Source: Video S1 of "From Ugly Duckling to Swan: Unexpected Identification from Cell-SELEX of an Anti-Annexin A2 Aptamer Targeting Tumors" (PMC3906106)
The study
Aptamers are short nucleic acids that fold into shapes able to bind a target. The authors selected 2'-fluoropyrimidine RNA aptamers on cultured hamster CHO cells, then chose one, named ACE4, and studied its target and its behaviour on cancer cells, including the human breast cancer line MCF-7.

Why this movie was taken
To follow the location of ACE4 over time in living MCF-7 cells. Cells grown on collagen-coated glass-bottom dishes were incubated with 10 nM ACE4 labelled with AlexaFluor 546 for 30 min at 37 °C, with tRNA added to limit nonspecific binding, then washed extensively to remove unbound aptamer before filming. The single panel merges red fluorescence (the labelled aptamer) with brightfield (the cells), taken on an epifluorescence microscope with an incubation chamber. The printed clock is in minutes, from 0 to 1320 (22 h); the interval between images is not stated. Scale bar 20 µm.

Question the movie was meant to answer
Where is the labelled aptamer in relation to the cells, and does its distribution change over time?

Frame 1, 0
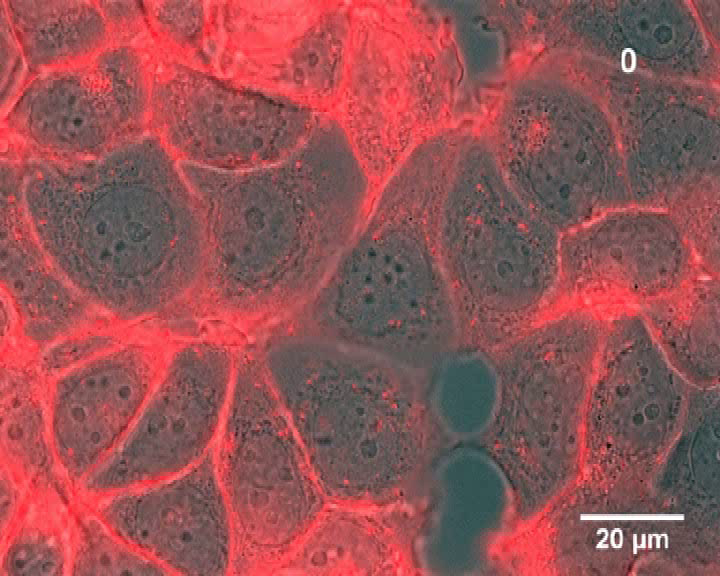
The MCF-7 cells, an epithelial breast cancer line, form a nearly closed sheet on collagen, each pressed against its neighbours. Their plasma membranes carry proteins that the cells continually internalise by endocytosis, then recycle or send to lysosomes. ACE4 is a folded RNA whose 2'-fluoropyrimidines resist many nucleases. Because free aptamer was washed away, the experiment is essentially a pulse-chase: it asks whether the bound ACE4 stays at the surface, enters the cells or is lost. The label reports the dye, so it cannot by itself show that the RNA remains intact.

At the start, ACE4 lies mostly at the cell surface, outlining cell-cell borders and reaching its highest levels where several cells meet. Two apposed membranes seen edge-on add their signal in epifluorescence, so bright borders need not mean that the target is concentrated there. Cell-free gaps are nearly unlabelled, which argues for binding to cells rather than to collagen. Small puncta already dot many cell bodies, and a few cells have a cluster beside the nucleus. These are probably endosomes filled during the 30 min at 37 °C, although some could be patches on the upper or lower membrane. Nuclei, with visible nucleoli, show no clear accumulation. Labelling also differs between cells, perhaps through target level or accessibility.

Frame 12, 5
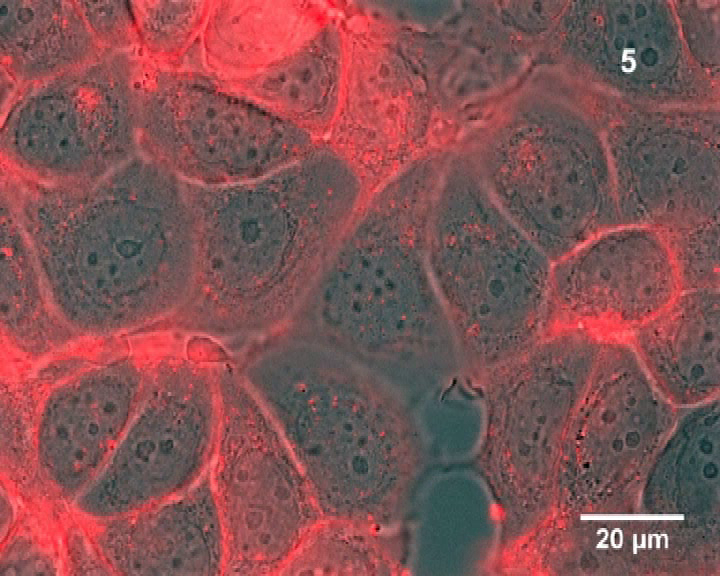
ACE4 is already leaving the cell-cell borders, while the internal-looking pool persists. Many borders that were broad and intense are now thinner and fainter, most clearly between the two tightly apposed cells at lower left, where a few bright puncta now sit beside or near the contact. Puncta stand out in many cell bodies, and the cluster next to one nucleus looks more compact. This fits endocytosis of target-bound aptamer, with early endosomes forming and moving inward within minutes. However, the puncta do not clearly gain as much signal as the borders lose, so dissociation into the aptamer-free medium, bleaching or a small focus change probably contributes. Nuclei still show no accumulation, and the most heavily labelled cells remain so.

The sheet is also alive and motile: cells have spread into the upper gap and partly over the smaller lower one, where a dark folded edge suggests membrane ruffling, probably driven by actin.

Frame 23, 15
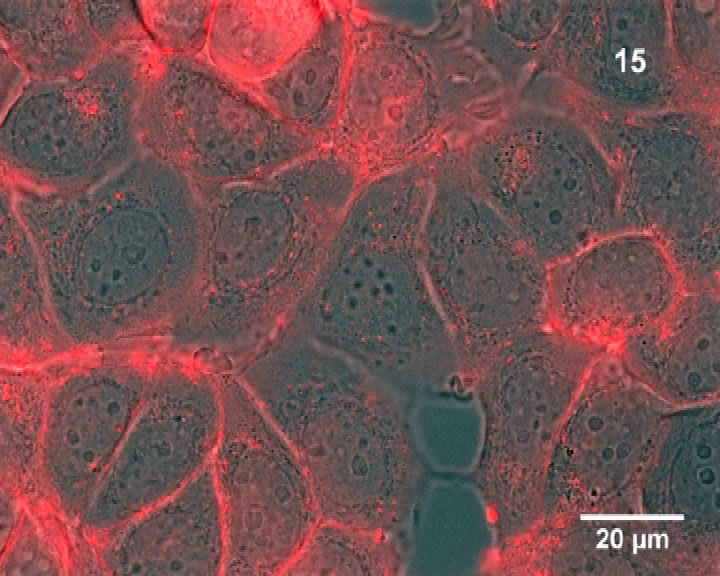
The cells are sorting ACE4 into two visible pools: one still on the plasma membrane, the other in vesicles probably moving through the endocytic pathway. In the cell to the right of the central group, scattered puncta have gathered into a tighter cluster beside the nucleus, while in the central pair small puncta now lie close around the nuclear rim. This suggests transport toward the perinuclear region, where late and recycling endosomes often collect, probably by dynein along microtubules, though individual vesicles cannot be tracked between these images.

The surface pool is far from exhausted. Diffuse label has faded around the lower-left cells, but their borders remain sharp, and one contact among the lower-right cells is more distinct than before. Nuclear outlines have sharpened too, so focus has shifted, and the earlier border loss was probably overstated. Nuclei still show no convincing accumulation.

Near the upper gap, wavy membrane folds suggest continued ruffling, while the small lower gap has widened slightly, so cell edges both advance and retract.

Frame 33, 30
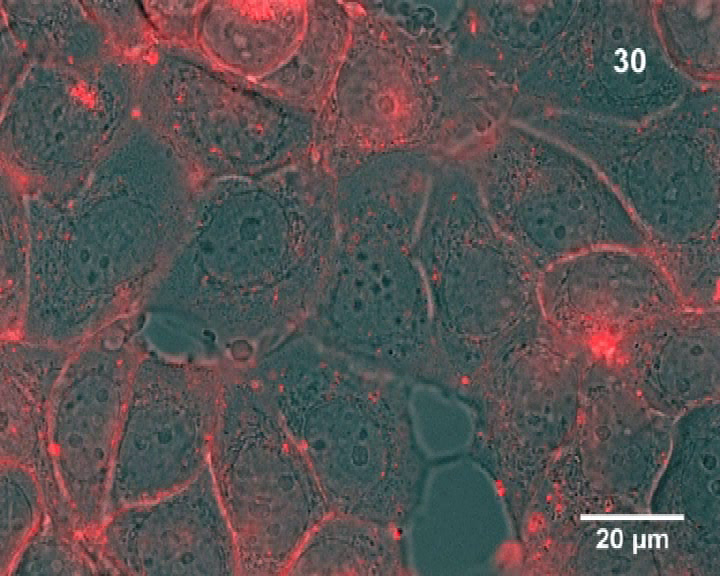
Surface ACE4 is declining across the sheet while the vesicular pool becomes more concentrated. Diffuse label over the cells has fallen by almost half since 15 min without a rise in the area covered by puncta, so much of the surface pool is probably dissociating or bleaching rather than simply moving inward. Thick, hazy borders have thinned to lines, and the upper-left cell has packed its loose puncta into one dense mass beside the nucleus, as expected if endosomes converge near the microtubule-organizing centre and perhaps fuse. The strongly outlined cell at right has lost much of its rim, while a bright focus now sits at its lower side; this could be a vesicle cluster or label at the junction.

Clearance is uneven: the contact between the two lower-left cells is more strongly labelled than before, through membrane tilt, focus or recycling. The cluster in the cell right of centre has largely dispersed or left focus, so my earlier reading of steady inward gathering there was too strong.

Above these lower-left cells, a gap has opened along the formerly brightest junction, so cell separation, probably driven by contractility, also removed signal there by ending membrane overlap. Nuclei remain without clear accumulation.

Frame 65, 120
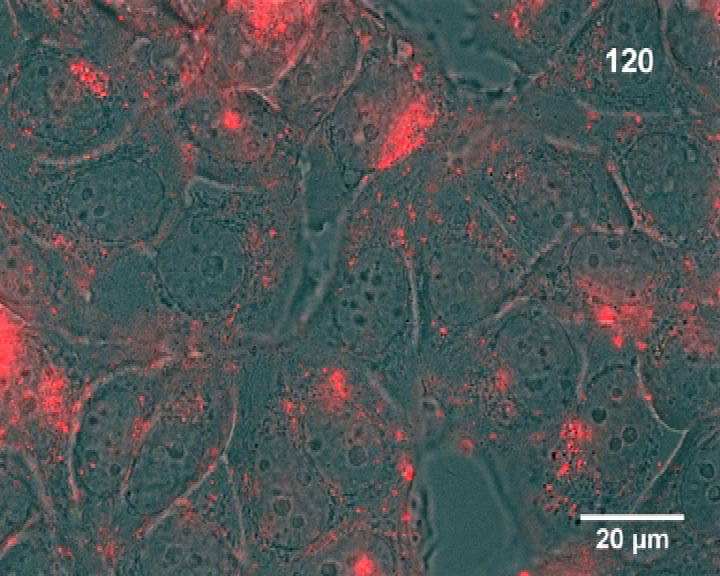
By two hours, most of the ACE4 still visible lies in vesicle clusters within the cells, but much of the starting label has gone. Overall signal above the cell-free background fell to about a third of its starting level by 60 min and has changed little since, without a matching gain in puncta. Endocytosis therefore probably accounts for only part of the surface loss; dissociation into the aptamer-free medium, recycling out of the cells and bleaching could explain the rest. Many contacts persist as pale brightfield lines, so cells separating cannot explain it. In the upper central cell, puncta gathered along one side of the nucleus and then condensed into a dense mass, while clusters also formed in several lower cells, probably as endosomes converged. No marker identifies late endosomes or lysosomes here.

The upper-left cluster loosened before regrouping and is still granular, so it is better read as crowded vesicles than as the fused mass I suggested. A compact focus overlies a neighbouring nucleus, but could lie above or below it; nuclei generally remain unlabelled.

The sheet keeps remodelling: a spreading cell closed the small left-hand gap, while a cleft later opened beside the central pair of cells.

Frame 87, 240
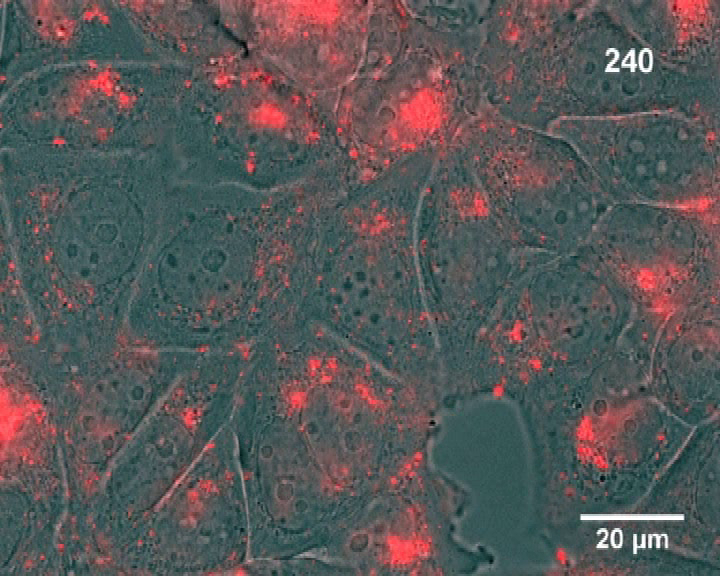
[clock 240] The cells are now mainly retaining and rearranging internalised ACE4, with only a small surface pool left. Long contacts beside the formerly clefted cells are pale and almost unlabelled, although an oblique lower-left border and a junction at the right edge still carry signal. Vesicle clusters remain bright. In the lower-right cell, a scattered column of puncta has become a dense crescent against the nucleus, and the upper central cell's spread-out label has regathered into a rounded mass. Dynein-driven clustering of late endosomes or lysosomes is a likely cause, but cell rounding could also crowd vesicles. The paired cells instead keep separate puncta around their nuclei, so compaction is not uniform.

Retention argues against rapid wholesale recycling out of the cells, but dye could stay trapped in lysosomes after RNA degradation. Nuclei still show no clear accumulation.

Cells have closed the cleft and nearly filled the upper gap, while the lower gap has extended upward as its margins retracted.

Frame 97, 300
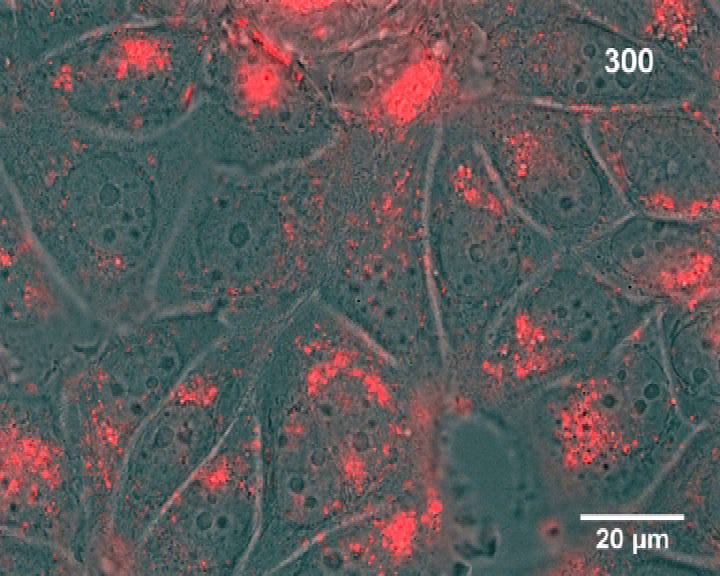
The cells keep ACE4 in vesicles, but the vesicle clusters are being rearranged in opposite directions in different cells. In the lower-right cell, the dense crescent has opened into a broad field of separate puncta interspersed with small dark, unlabelled bodies, so compaction there was reversible, not a one-way step to a fused compartment. This could reflect a shifting balance of dynein- and kinesin-driven transport, or the cell flattening. Meanwhile the upper central cell keeps a dense mass, now elongated, and a lower central cell has gathered coarse puncta into an arc capping its nucleus.

The paired cells show fewer perinuclear puncta, through vesicle loss, degradation or a focus change. Surface label remains low, yet part of the long central contact carries signal again; recycling is possible, but so are vesicles lying alongside. Nuclei still show no clear accumulation.

The lower gap has narrowed, and hazy, out-of-focus label along its left side suggests raised cell margins.

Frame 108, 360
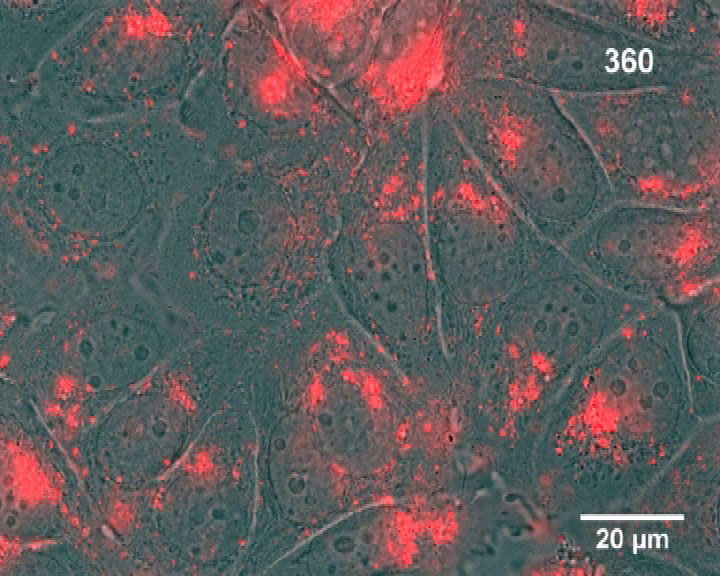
[clock 360] The cells retain ACE4 in vesicles whose packing keeps changing. In the lower-right cell, the broad field has regathered into a dense mass against the nucleus, leaving a fringe of separate puncta among unlabelled granules. This second compaction supports reversible positioning, probably by microtubule motors, although changing cell shape could contribute. The central cell has also collected its scattered puncta at one end of its nucleus, whereas the lower central cell keeps its perinuclear arc and the upper central mass has spread and become streaky.

Puncta again ring the nuclei of the paired cells, so their apparent loss at 300 was probably largely a focus effect rather than degradation. Most contacts remain pale, with only isolated puncta along the long central one, giving little support for sustained return to the surface. The haze over the lower-right nucleus probably comes from the adjacent mass; nuclei show no clear accumulation.

Neighbouring cells have largely covered the lower gap, with folded edges there suggesting active, probably actin-driven spreading.

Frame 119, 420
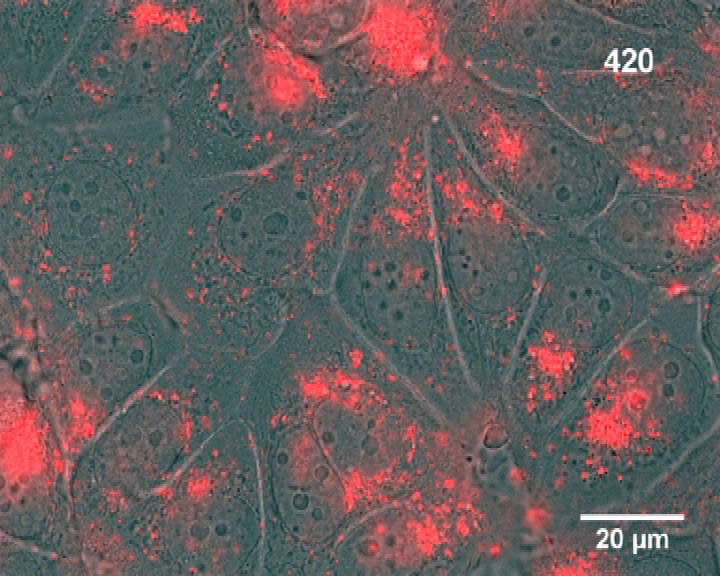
The cells still hold ACE4 in vesicles seven hours after the wash, and keep redistributing them around their nuclei. The lower central cell's arc has partly broken up into a cluster above the nucleus and another along its lower side, while the dense mass in the cell below has loosened into coarse puncta. The upper central cell shows the opposite: its streaky label is now a compact, rounded mass. Such unsynchronised changes fit local transport and cell-shape changes better than one maturation step.

In the lower-right cell, the cluster has spread over part of the nucleus and includes a ring-like focus. This may be an enlarged vesicle labelled at its rim, or several vesicles side by side; overlap cannot show nuclear entry.

Contacts remain mostly pale, with thin or punctate label on a few. Several run straight toward the upper central cell, suggesting actomyosin tension. At the left edge, a dark fold and labelled haze suggest a raised or advancing cell margin.

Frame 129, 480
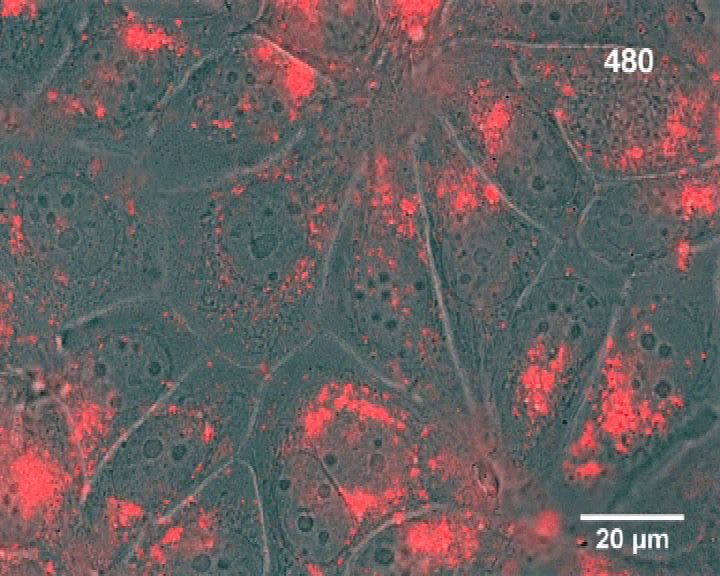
Eight hours after the wash, the upper-right cell is probably entering mitosis with its ACE4 still in vesicles. Its nucleus, recognisable an hour ago, has given way to a field of short dark granules, as expected if chromosomes are condensing, and its ACE4 crescent has opened into puncta around that field. The cell is still flat, and without a DNA marker granules overlying the nucleus remain an alternative.

In the lower-right cell, the cluster that lay over part of the nucleus now forms an irregular column beside it, along the cell border. The exposed nuclear area is largely unlabelled, which supports overlap over nuclear entry. The ring-like focus is no longer distinct, so it may have been a transient arrangement of vesicles or a structure now out of focus.

Elsewhere, the lower central cell has rebuilt its perinuclear arc while keeping a second cluster below the nucleus, and the cell beneath has regathered its puncta into a dense mass, probably through microtubule transport and changing cell shape.

Most contacts remain pale, giving no sign of broad return to the surface. The upper central mass has shifted toward the field edge, so its reduced visible area cannot be read as clearance.

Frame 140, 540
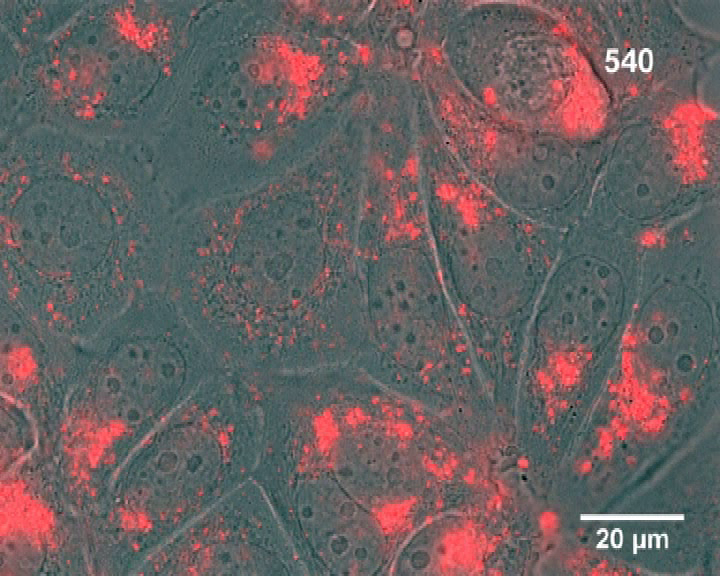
Nine hours after the wash, the clearest change is in the upper-right cell, which has probably rounded up in mitosis while keeping its ACE4. Its dark granular field, most likely condensed chromosomes, is now compact and central within a sharp, curved border, with no nuclear outline. Its scattered puncta have become a dense mass on one side. Actomyosin-driven mitotic rounding and displacement by the spindle probably crowded the vesicles, so this compaction need not reflect new uptake or maturation. No chromosome plate is resolved, and contraction under stress remains a weaker alternative. The cell seems to have shifted over the neighbour below, whose own cluster has loosened, while the cell to the right has extended its cluster along its nucleus as the surrounding cells rearranged.

Elsewhere, vesicle packing remains unsynchronised: the lower central arc is breaking into coarse clumps, the lower-right column persists, and the paired cells keep separate puncta around their nuclei. Contacts remain largely pale, with isolated puncta on the long central one. Nuclei show no clear accumulation.

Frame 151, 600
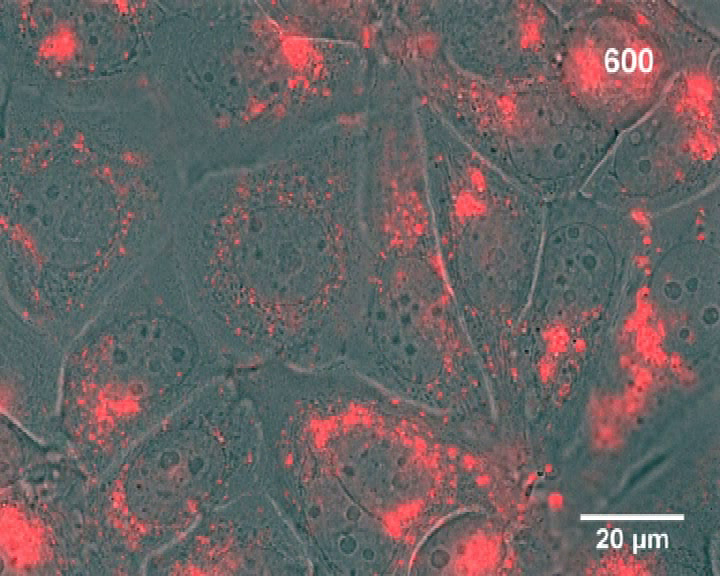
Ten hours after the wash, the mitotic-looking upper-right cell has given way to two cells, possibly its daughters. A flat cell with a visible nucleus and its own ACE4 cluster now lies beside a round body filled with hazy label, both near where the single rounded cell stood. The granular field is gone. Division would fit, and would share ACE4 between both cells, but one looks much flatter than the other and the hour between images leaves their identity unresolved; the flat cell could be a neighbour. The haze suggests that the round body is raised above focus.

Below it, neighbouring cells now meet along sharper, straighter contacts, one with a small dark break, probably reflecting actomyosin tension. These contacts are almost unlabelled, so the remodelling has not brought ACE4 broadly back to the surface.

In the lower-right cell, the column now trails a string of puncta along the border, consistent with vesicles spread along microtubules, though no track is visible. The lower central cell has rebuilt its arc again, another sign of reversible packing. Nuclei show no clear accumulation.

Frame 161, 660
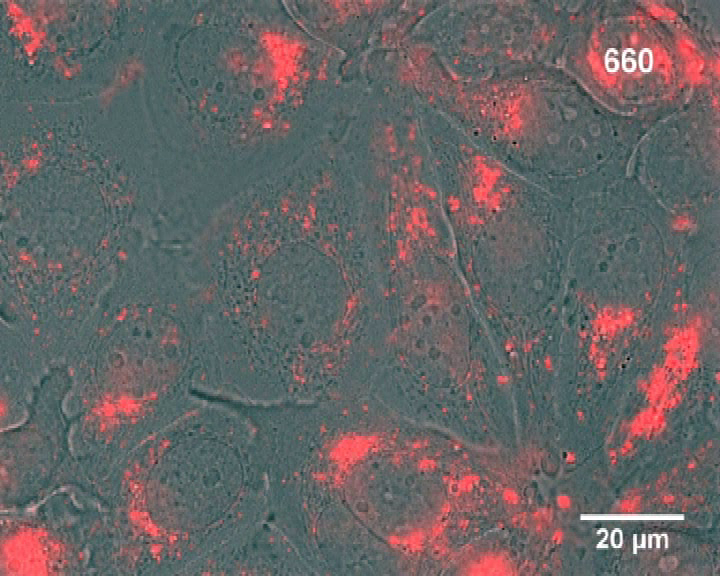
Eleven hours after the wash, the cells still carry ACE4 in vesicles, while the sheet changes shape around them. In the lower-right cell, the irregular column and its trailing string have gathered into a dense oblique band. Its formerly blurred lower end is now sharper, and the nearby dark fold is gone where puncta-bearing cytoplasm now lies, so that margin has probably flattened or been covered by a neighbour. The lower central arc has separated again into clumps on opposite sides of the nucleus, and the upper central mass has loosened into a granular crescent.

At upper right, the round body now shows label arranged around a paler centre within a sharp curved border. The pale centre is probably a nucleus, so the cell has persisted rather than detached, as a daughter respreading after division would, though its identity remains uncertain. The straight contacts beside it have become curved, perhaps as tension relaxed or cells shifted.

Dark, wavy edges at lower left suggest ruffling or overlapping margins, with little label. Faint haze over a few nuclei is probably out-of-focus vesicle signal, not demonstrated nuclear entry.

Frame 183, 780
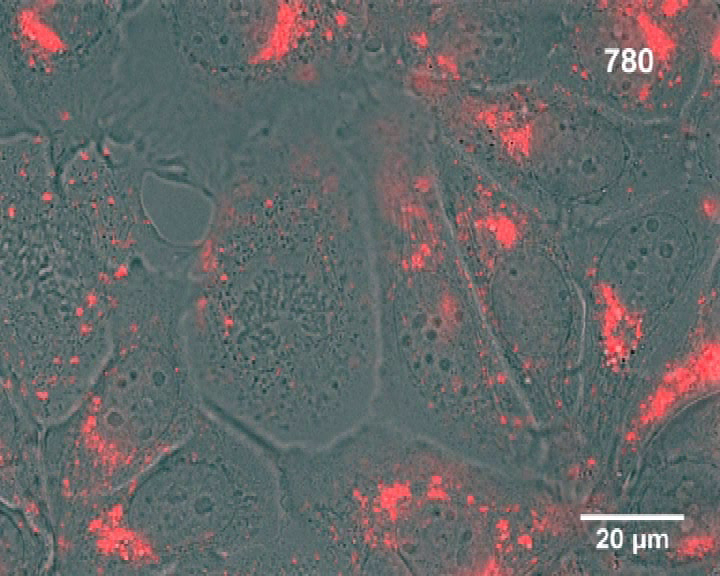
The paired cells appear to be entering mitosis together, which would suit sister cells sharing cell-cycle timing. Both nuclei have lost their outlines and nucleoli. In their place lies a mass of short, dark, rod-like bodies, loosely radial in the central cell, as expected for condensed chromosomes in late prophase or prometaphase. The nuclei were still recognisable at 720, so this took about an hour or less; without a DNA marker, granules overlying the nuclei remain an alternative. Their ACE4 puncta now lie mostly around the chromosome area, as separate vesicles that the cells could pass to daughters.

These cells have sharper, curved borders, and a smooth-edged gap has opened between them, probably because they are retracting as they begin mitotic rounding. The wrinkled margins nearby fit pulled membrane.

In the lower-right cell, the vesicle band split and blurred, then re-formed as a curve along a neighbour's edge. The raised upper-right cell seems to have flattened while keeping its label, arguing against detachment. Contacts remain largely pale.

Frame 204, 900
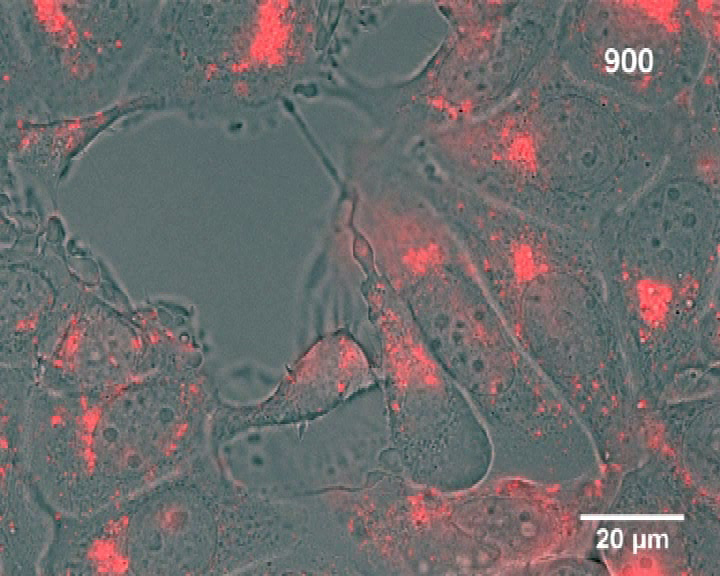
The paired cells have probably divided, while the sheet tore open around them. At 840 the left one had become what look like two rounded, refractile bodies side by side, carrying ACE4; by 900 two flat cells with small nuclei lie there. The central cell stayed flat at 840, its chromosome-like granules coarser and its puncta crowding along the gap margin. By 900 it too had given way to two contracted bodies, one small and spiky-edged, the other narrow with granules in its bulbous end. Each is packed with ACE4 near the other, as unspread daughters could be. No metaphase plate or cleavage furrow was caught and neighbours cannot be excluded, so contraction under stress remains possible.

The gap grew from under 100 µm² at 780 to roughly 1,500 µm². Mitotic rounding partly releases a cell from its substrate, leaving retraction fibres (PMC7614879), so two divisions side by side could have opened this thin part of the sheet. The thin strands, one beaded, and bubble-like structures at the margins fit retraction fibres and blebs.

The exposed gap is unlabelled, so the cells left little detectable ACE4 on the substrate. Elsewhere vesicles persist: one cluster at right compacted, while the lower-right band broke into scattered puncta or moved out of view. Most intact contacts remain pale.

